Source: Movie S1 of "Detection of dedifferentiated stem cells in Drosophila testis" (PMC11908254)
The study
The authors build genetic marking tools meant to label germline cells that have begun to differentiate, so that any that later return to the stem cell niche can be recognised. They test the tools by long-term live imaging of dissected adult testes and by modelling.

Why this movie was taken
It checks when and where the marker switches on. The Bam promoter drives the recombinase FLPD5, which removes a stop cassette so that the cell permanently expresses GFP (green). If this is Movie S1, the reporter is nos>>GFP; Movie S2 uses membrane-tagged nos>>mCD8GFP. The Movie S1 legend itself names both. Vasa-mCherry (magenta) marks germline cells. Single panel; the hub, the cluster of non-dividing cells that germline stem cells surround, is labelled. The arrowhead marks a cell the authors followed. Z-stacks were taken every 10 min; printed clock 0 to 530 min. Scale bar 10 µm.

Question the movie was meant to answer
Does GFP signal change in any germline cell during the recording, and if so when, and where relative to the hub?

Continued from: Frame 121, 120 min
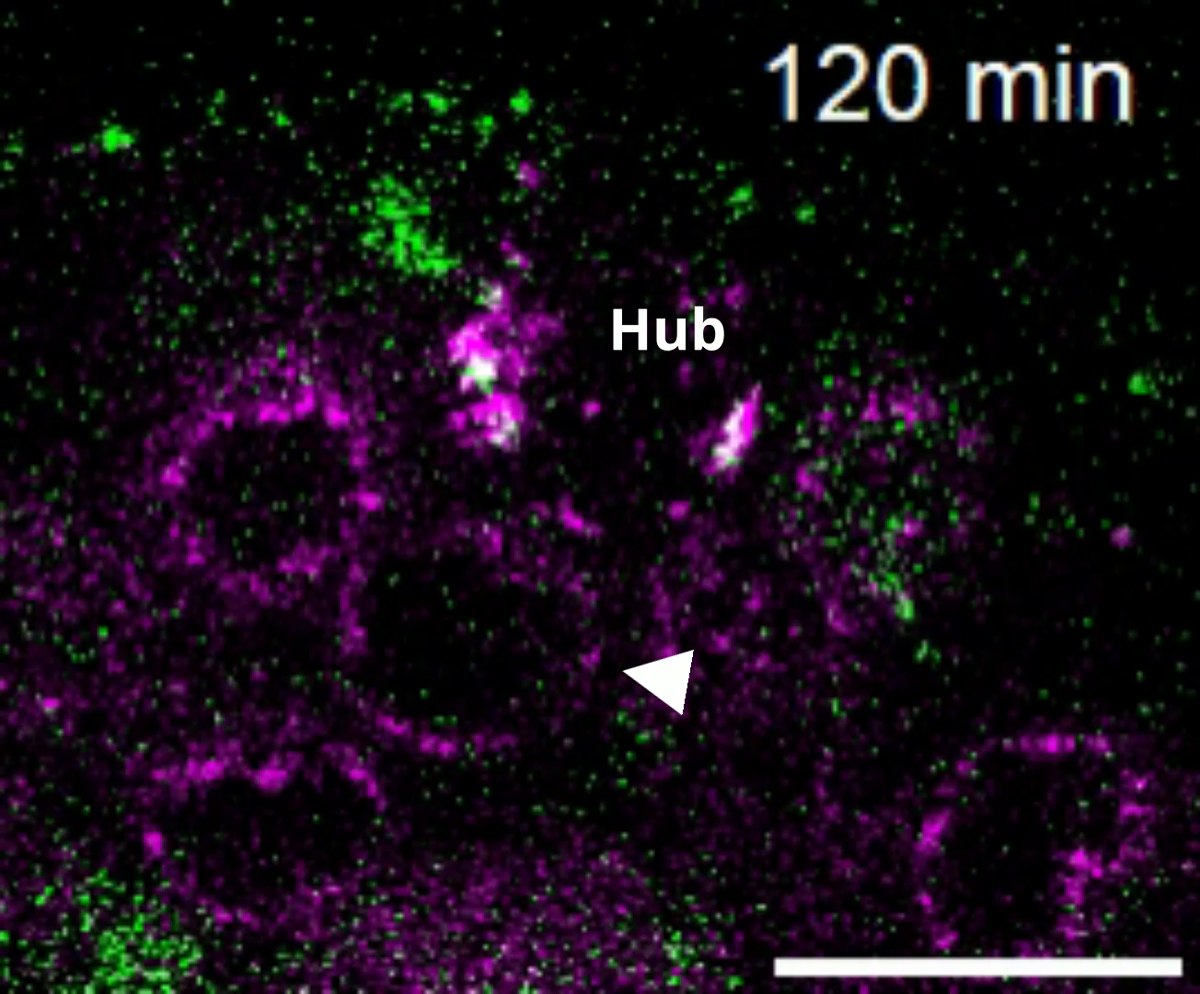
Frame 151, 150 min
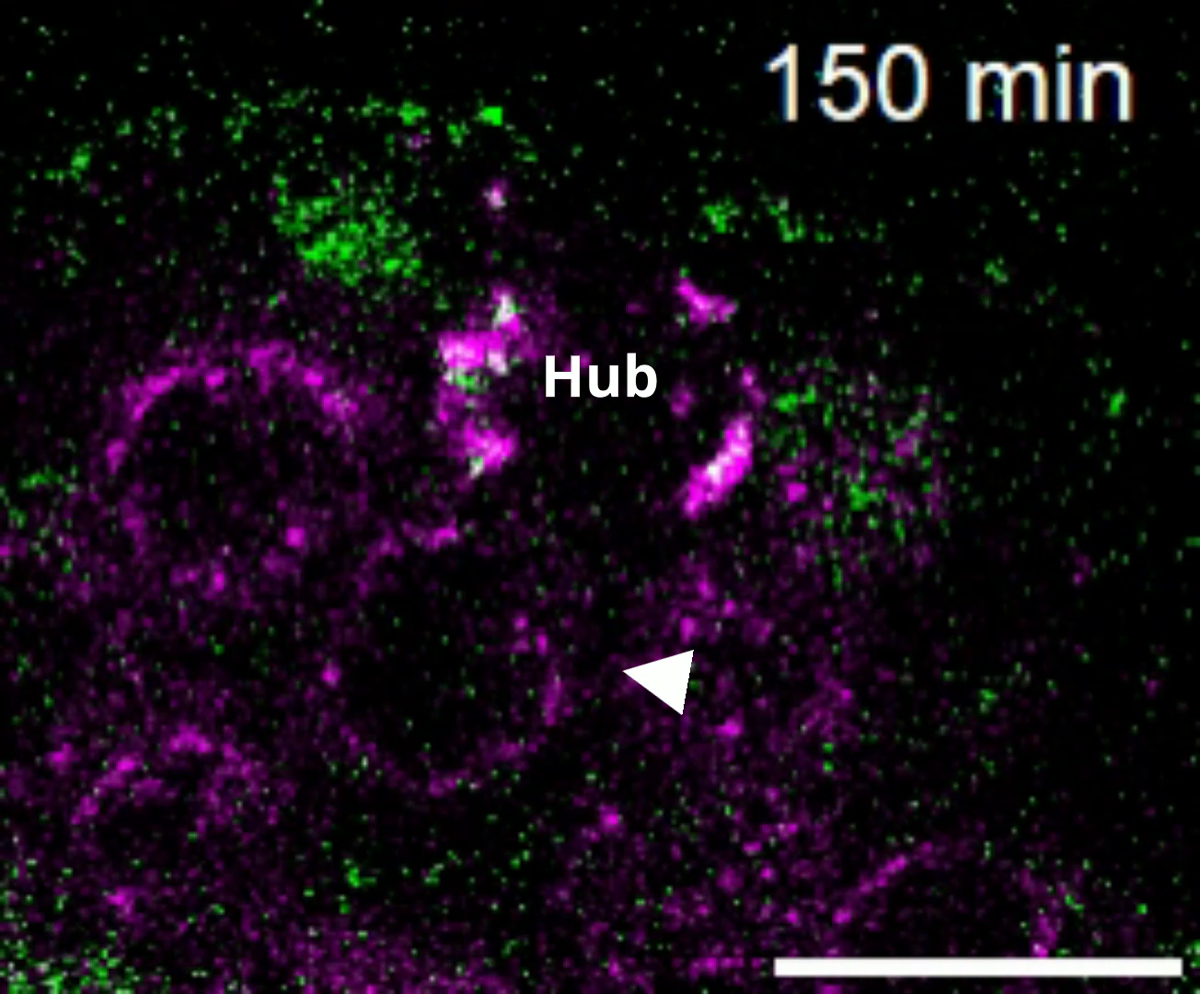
The niche still shows no convincing switch-on. The arrowhead cell's nucleus loses much of its Vasa outline at 140 min, then lies inside a fragmentary ring about 6 µm across at 150 min, still GFP-free and without daughters. It has therefore probably not recombined, or has not yet made visible GFP.

The testis-tip structure has kept its GFP-channel signal since 100 min, thinning at 130 min and spreading into a looser patch about 3.5 µm wide by 150 min. It lies outside the neighbouring germ cell's perinuclear Vasa and still carries almost no Vasa of its own. Because germ cells should contain Vasa, this makes a non-germline source, such as the testis sheath, more likely, though a thin slice through a labelled germ cell remains possible.

The germ cell with the haze stays weak and patchy, while the distant cell's signal fades toward the edge of view, probably as it leaves the plane. Vasa clumps now flank both sides of the hub, fitting concentrated nuage at GSC–hub contacts.

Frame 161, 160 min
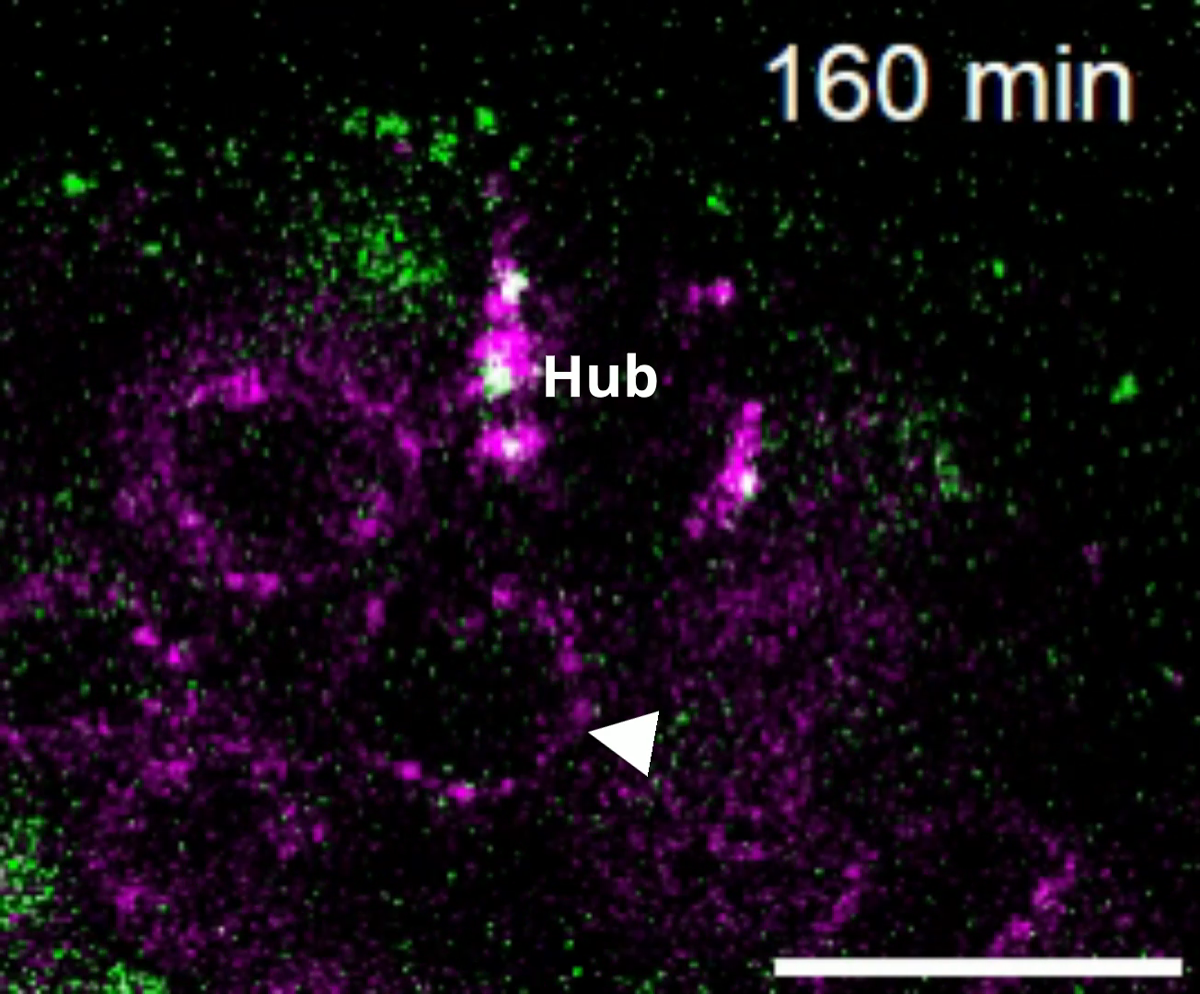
The niche still shows no switch-on. The arrowhead cell keeps one undivided nucleus, its Vasa rim now a more even circle about 6 µm across. The sparse GFP-channel specks inside it match the background, so visible reporter expression has not begun.

The germ cell with the haze loses much of its mottled signal in both channels. Joint loss of Vasa and GFP suggests the plane has left that cell rather than that it has shut off expression. The testis-tip patch also thins, while GFP strengthens at the edge of view about 18 µm from the hub. Stable GFP shifting through the plane again explains these opposite changes.

Dense Vasa clumps beside the hub now line up in a column about 6 µm long, with GFP-channel signal in their centres. They lie roughly 2 µm from the nearest nuclear rim, so my earlier label of GSC nuage was too firm: they could be cytoplasmic Vasa granules near the hub contact or autofluorescent material.

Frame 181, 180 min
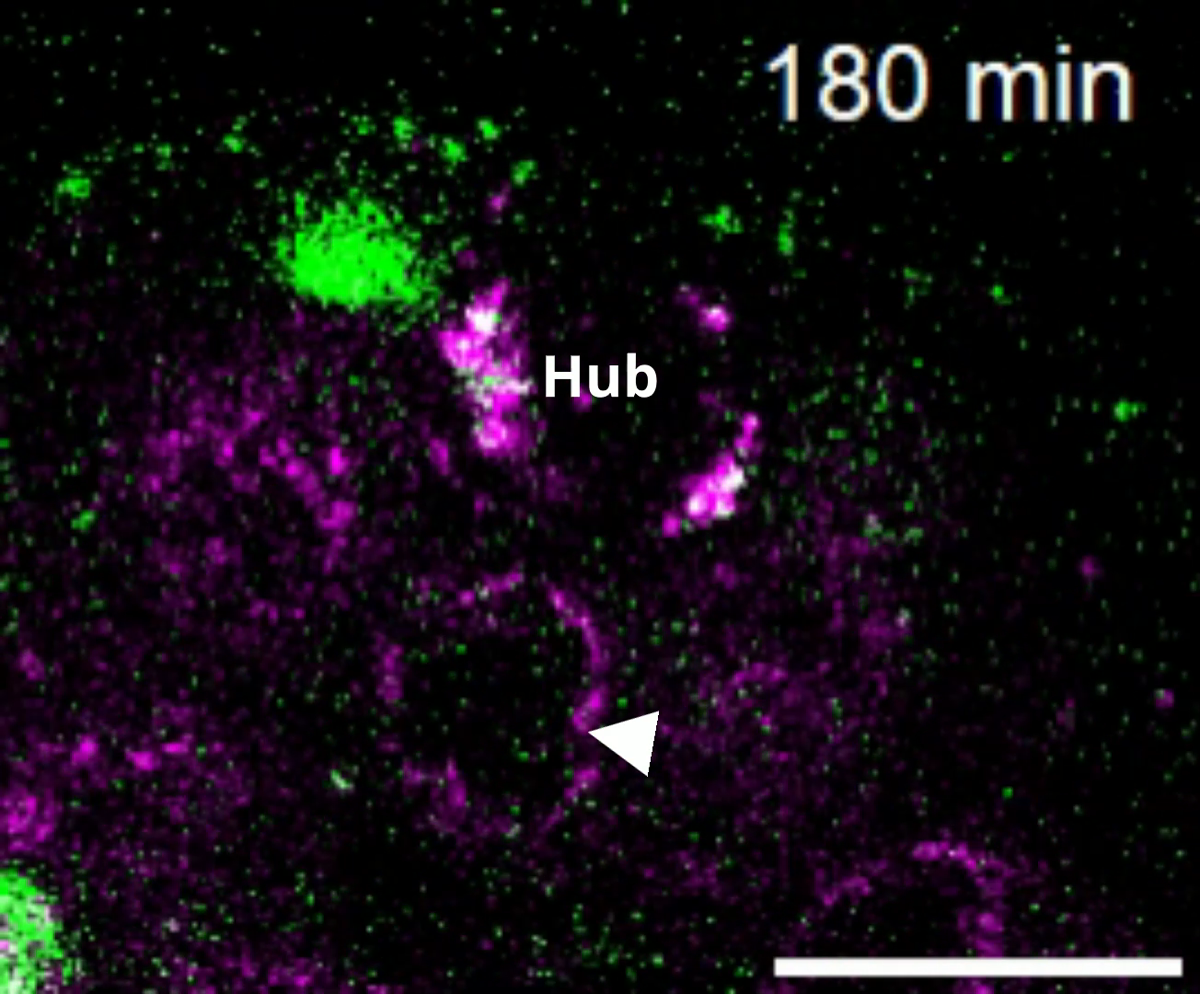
The structure near the testis tip now carries the strongest GFP near the niche, but this is probably not a stem cell switching on the marker. Its signal builds in two steps over 20 min, from a sparse haze to a dense oval about 4 by 2.5 µm, a few micrometres from the hub. Meanwhile the nuclear ring of the germ cell beneath it shrinks and breaks up, and another perinuclear arc appears deeper in the testis, so stable GFP moving into the plane remains the likeliest cause. Real accumulation in an already labelled cell cannot be excluded. The oval still lacks its own Vasa ring, leaving a non-germline source possible.

The distant cell brightens too, so the opposite swings I stressed earlier are not a consistent pattern and support a plane shift less strongly than I suggested.

The arrowhead cell keeps one undivided nucleus, partly rimmed by Vasa and GFP-free, so it still shows no sign of reporter expression.

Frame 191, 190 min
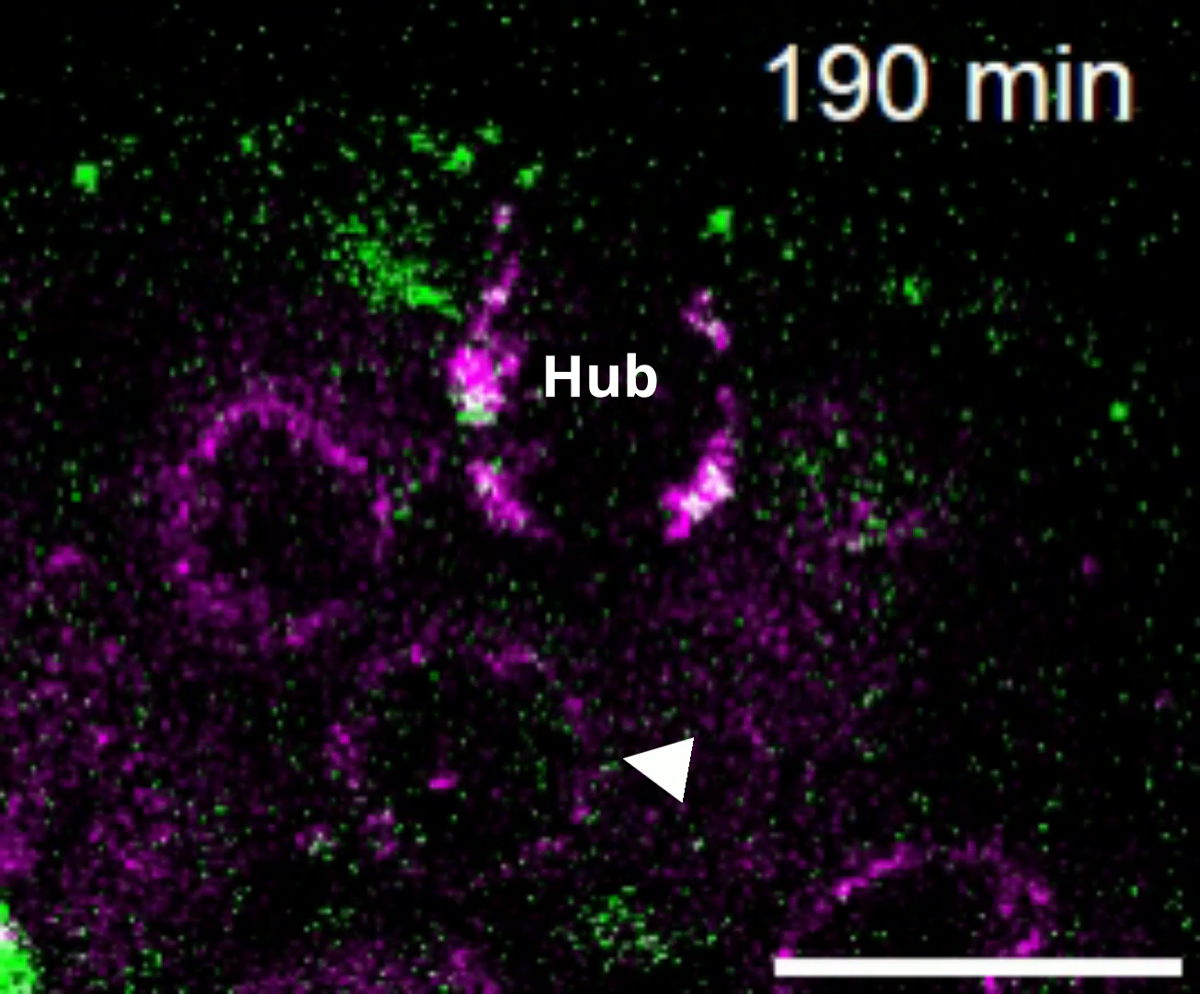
The 180 min GFP peak near the testis tip was probably not a switch-on: by 190 min the dense oval has collapsed to a sparse haze and a narrow streak. GFP is too stable to disappear by turnover in 10 min, so the labelled structure has probably slipped out of the plane, which weakens the real accumulation I left open. In support, the germ cell beneath it regains an almost complete perinuclear Vasa ring, about 5–6 µm across and GFP-free, while the arrowhead cell's ring breaks up. That cell stays GFP-free, with no daughters visible.

The dense Vasa clumps now form a cup along both flanks and the lower edge of the hub, enclosing its Vasa-poor interior. This arrangement strengthens the case for Vasa granules at GSC–hub contacts, though the overlapping GFP-channel signal is unexplained.

A weak GFP haze also appears just beyond the arrowhead cell, away from the hub; it must persist before it can count as expression.

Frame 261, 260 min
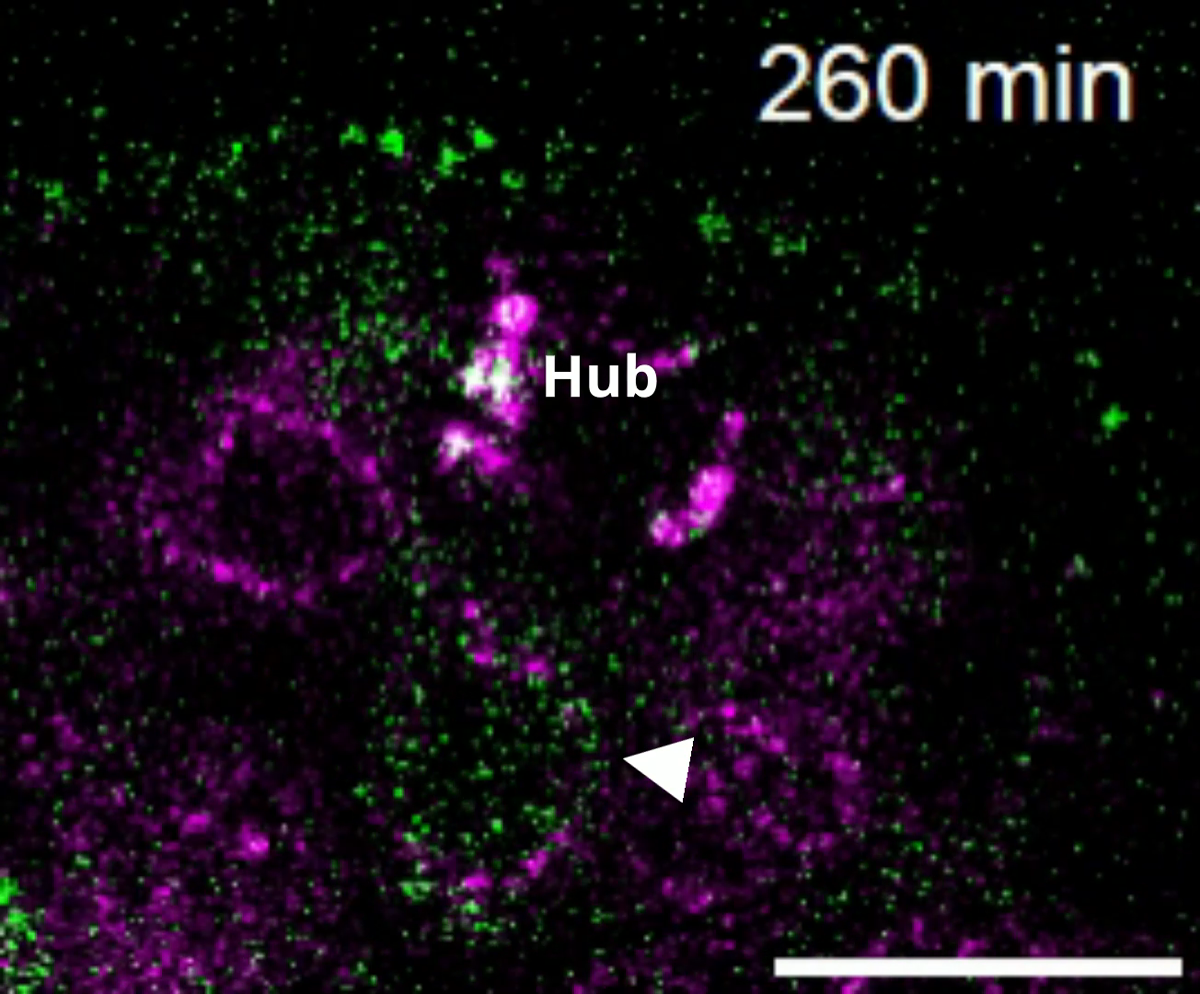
The arrowhead cell, next to the hub, has begun making visible GFP, the first convincing switch-on at the niche. Its nuclear signal, near background until 190 min, reaches about two to three times its early level by 200–210 min, four to five times by 240–250 min and more than five times by 260 min. At 230 min its Vasa rim is as complete as at 160 min, yet GFP now lies inside it, so focus alone is a poor explanation. The flanking germ cell's Vasa-ringed nucleus stays at background, arguing against a general rise.

This slow climb fits new GFP accumulating after FLPD5 removed the stop cassette; recombination itself must have come earlier, at an unseen time. GFP spread through the nucleus indicates freely diffusing GFP rather than the membrane-tagged form, which leaves the nucleus dark in the companion movie. That favours Movie S1, whose legend calls the arrowhead cell a GSC.

The nucleus stays single, roughly 3 µm from the hub's inner edge, so the marker need not wait until cells leave the niche. One plane cannot itself show hub attachment. The tip patch disperses after 210 min, and the haze beyond the arrowhead cell persists to 220 min as a compact, Vasa-poor spot, then fades.

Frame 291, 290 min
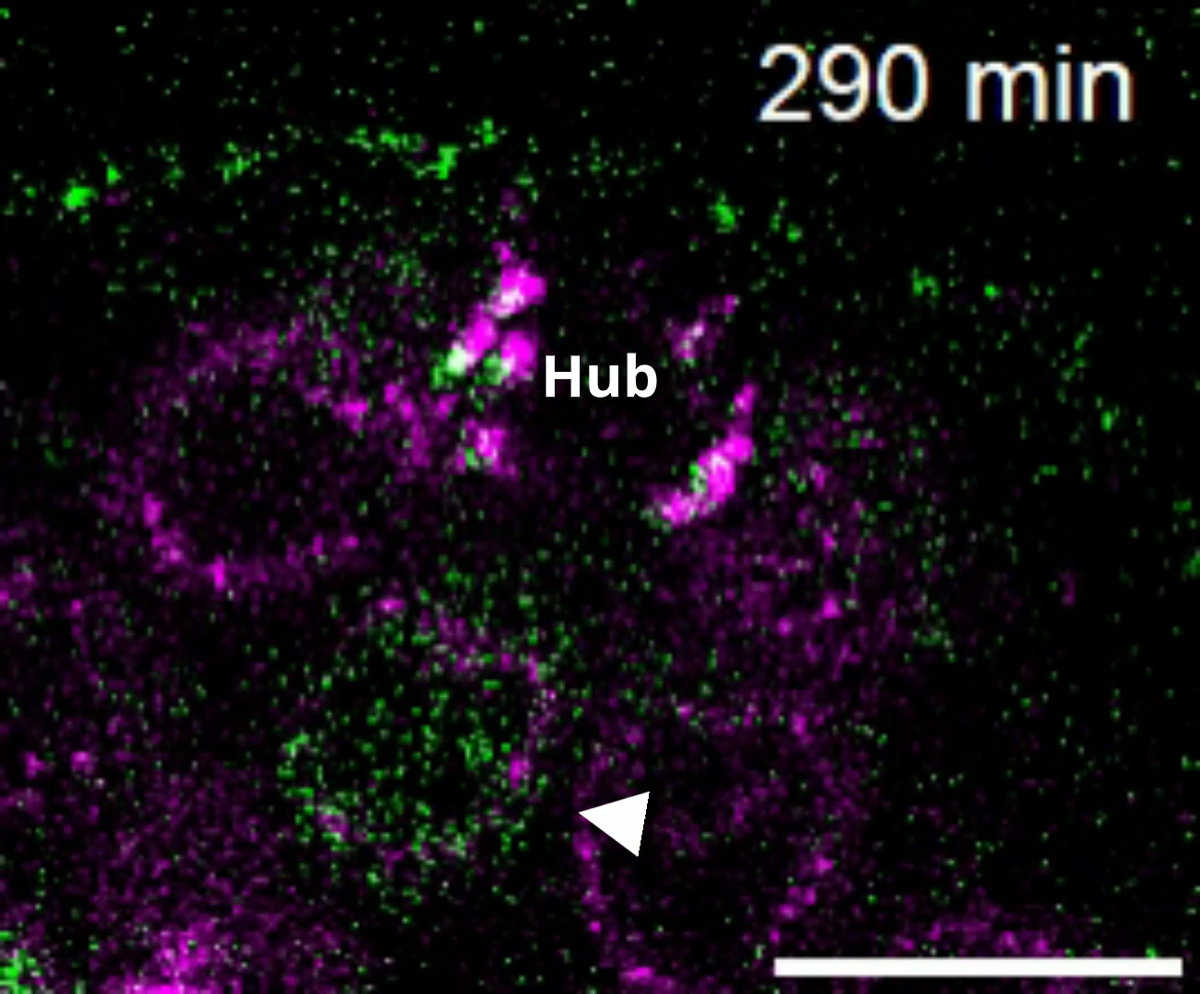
The arrowhead cell keeps adding GFP, which strengthens the case for a switch-on beside the niche. Its nuclear signal rises by about half again between 260 and 280 min and is similar at 290 min, now framed by a patchy Vasa rim about 6 µm across. The flanking germ cell and another Vasa-ringed nucleus next to the arrowhead cell remain dark, so the gain is not a general rise in background. This slow gain fits continued synthesis of a stable protein after recombination.

A thinner GFP haze extends beyond the nuclear rim toward the hub, especially at 270–290 min. It is probably this cell's cytoplasm, as expected for freely diffusing GFP. If so, the cell still reaches close to the hub, but one plane cannot show whether it is attached. The nucleus shifts sideways by 1–2 µm without moving clearly farther from the hub, and it stays single, so neither division nor departure from the niche accompanies this rise.

